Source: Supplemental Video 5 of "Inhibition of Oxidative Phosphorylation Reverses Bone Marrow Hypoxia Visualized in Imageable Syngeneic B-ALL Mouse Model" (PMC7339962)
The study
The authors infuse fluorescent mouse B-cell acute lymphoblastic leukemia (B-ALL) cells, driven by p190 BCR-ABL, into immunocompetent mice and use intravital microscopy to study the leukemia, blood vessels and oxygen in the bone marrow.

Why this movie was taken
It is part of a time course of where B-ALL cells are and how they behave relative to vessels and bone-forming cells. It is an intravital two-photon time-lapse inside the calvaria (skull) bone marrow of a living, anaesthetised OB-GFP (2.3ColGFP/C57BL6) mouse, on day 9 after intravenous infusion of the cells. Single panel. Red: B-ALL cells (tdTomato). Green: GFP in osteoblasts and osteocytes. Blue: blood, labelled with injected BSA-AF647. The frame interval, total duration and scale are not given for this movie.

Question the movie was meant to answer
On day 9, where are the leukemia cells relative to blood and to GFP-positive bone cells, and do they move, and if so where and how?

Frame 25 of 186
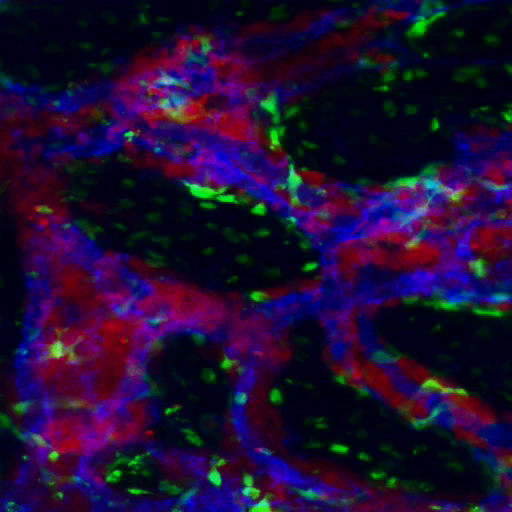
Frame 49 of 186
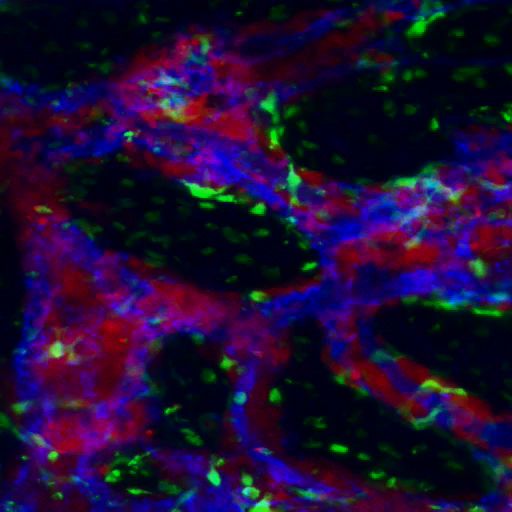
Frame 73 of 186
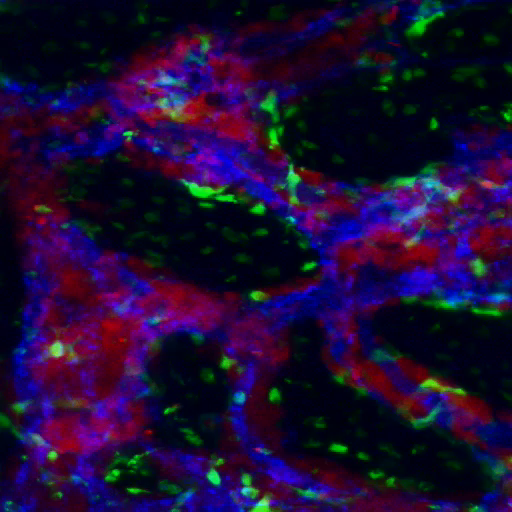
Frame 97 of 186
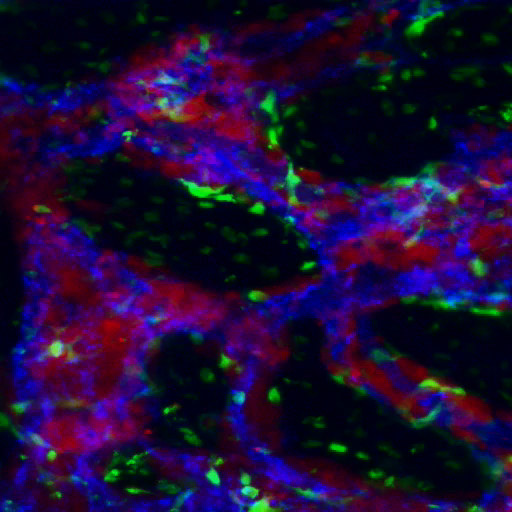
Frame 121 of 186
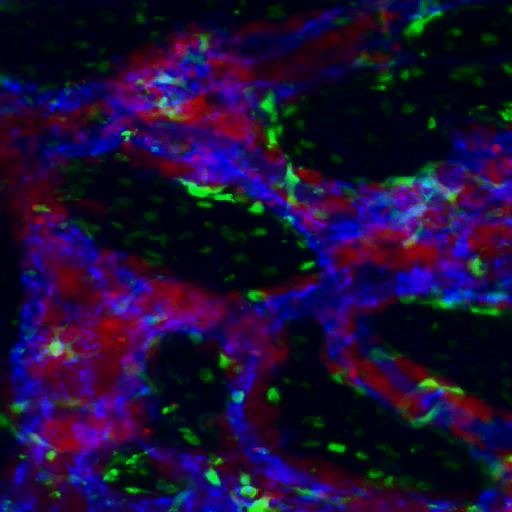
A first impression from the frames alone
Single leukemia cells repeatedly use one lumen, and may be slowed there rather than freely flowing. Seen (earlier notes): about ten brief tdTomato-positive sightings fall on one vessel axis, most lasting one scan, one lasting about three. Known: a cell in fast flow is normally smeared into a line or missed by a raster scan. Inference: bodies that still look cell-like were probably rolling, briefly arrested or in slow flow, unless each scan is averaged or projected. Repeated use of one lumen would then mark a local site of homing, exit or slow blood, rather than generic circulation.

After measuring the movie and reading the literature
Leukemia cells ride blood through one marrow vessel
Single leukemia cells flash past 13 times in one small bone-marrow vessel of one mouse, but nearly half are smeared by motion and the rounder ones fit ordinary slow marrow blood flow, so the movie does not show that they are being held back.

What cannot be tested comes first. Whether these leukemia cells are slowed needs the plasma speed in the same vessel, a depth series and the frame interval. The movie supplies none of them.

The sightings themselves are real. The movie is 32 scans, each repeated about six times. A detector for red bodies present in one scan only finds 37, and 13 of them, in nine scans, lie along one oblique vessel beside the branched GFP cells. They are far above noise, red only, and sit in blue blood signal.

The vessel is favoured but not exclusive. Four comparable bright sinusoids together show four events, against 13 here (p=2.5e-5), or four scans against nine (p=0.0016). The excess survives changes of threshold and mask, and compact or moderately smeared test cells are recovered at least as well in the other lumens. Against it, the axis was picked after looking, a short strip nearby is denser per area, and the detector is nearly blind everywhere to defocused cells and to long faint streaks. The empty smooth grey vessels may carry cells too fast to see.

The slowing argument is weak. It assumes that a cell-like shape means slow rolling. Six of the 13 are in fact smeared along the vessel and seven are compact. The Methods give 600 Hz bidirectional scanning. If that applies here, a cell at the published sinusoid speed of 0.2 mm/s moves only two or three micrometres while it is scanned, and looks nearly round. The compact cells therefore need no rolling or arrest. Against my reading, the streak speeds come out above the published sinusoid range, three streaks fit the motion model less well than a free ellipse, and real cell elongation would look similar.

What survives is relative. Smeared and compact cells both occur in one segment, even at one spot. Two bodies near its edge stay roughly six to eight scans and vanish. Pauses are possible, but abrupt arrivals and losses occur all over the field.

The one other time-lapse, on day 3, shows no such line of events; it is a different field at an unknown interval.

The authors already say of this movie that cells were largely immotile except those passing through the vascular bed with the blood flow. Flowing marrow cells were also seen in calvarial vessels after transplantation. Only the uneven count between sinusoids, in one field of one mouse, is unreported. Its cause is untested, so I score it as a weak lead.

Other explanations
(a) Some cells roll or pause (30%; compatible with the best explanation). For: 7 of 13 are compact and slow relative to 6 of 13 streaks, including at one spot; two bodies stay about 6-8 scans near the lumen edge and vanish. Against: flow varies across a lumen and over time; the resident bodies may be outside the lumen or at another depth; 65 abrupt arrive/leave events occur field-wide, so they do not mark this vessel.
(b) A real hot lumen, by upstream shedding or local slowing (15%). For: 13 vs 4 events, 9 vs 4 scans, stable over thresholds and masks. Against: post hoc choice, one field, denser strip at x=477, depth and lumen volume unknown.
(c) Visibility bias as a major contributor (45%). Against: compact spots are recovered at 94-100% in every lumen and moderate streaks at 81% on the axis against 83-99% elsewhere, so the bias does not favour the axis for these. For: long faint streaks are recovered at only 2-10% and defocused cells at 3-9% anywhere, so absence elsewhere, especially in the smooth grey vessels (probably arterioles, inference), cannot be read as absence of cells.
(d) Codec or noise artefact (<2%): peaks far above noise, inside vessels, following scan boundaries.
(e) One cell seen more than once (10% for some pairs): 4 scans hold two or more axis sightings, 2.0 expected, p=0.065. The by-scan count allows for this.

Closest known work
PMC7339962 (source, opened): same movie, reports cells passing with the blood flow; no lumen preference or speed.
PMC5343427 (passages opened), nearest other paper: two-photon mouse calvaria, transplanted DsRed marrow cells flowing in vessels or moving slowly along the wall of large vessels while most are stationary. Same kind of event; normal marrow cells, not B-ALL. What is left as new: only the uneven count between sinusoids and the mixed smeared/compact shapes in one segment.
PMC7156750 (passages opened): calvarial sinusoid blood velocity 0.2 +/- 0.1 mm/s, arteries and arterioles about 2; no leukemia.
PMC6610068 (passages opened): scan speed and direction change a moving blood cell's apparent size; brain line scans.
PMC2212463 (Mazo et al. 1998, progenitor rolling in marrow microvessels): title only, from a reference list; could not be opened.
PMC6770432 (blast-selectin binding): abstract only.

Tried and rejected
Codec, keyframe and noise artefact (rejected). Drift (registered). Threshold and mask width as the source of the excess (rejected). Red background hiding compact or moderately streaked cells elsewhere (rejected); hiding of long faint streaks or defocused cells could not be rejected. Repeat images of one cell (p=0.065, unresolved). Arrivals and losses of resident cells as a marker of this lumen (65 field-wide, not specific). My first statement that no line rate is given was wrong: Methods state 600 Hz bidirectional for the FaST-PLIM fluorescence. I also corrected the Video 4 count from 3 to 4. Searches found no closer leukemia rolling or line-scan study.

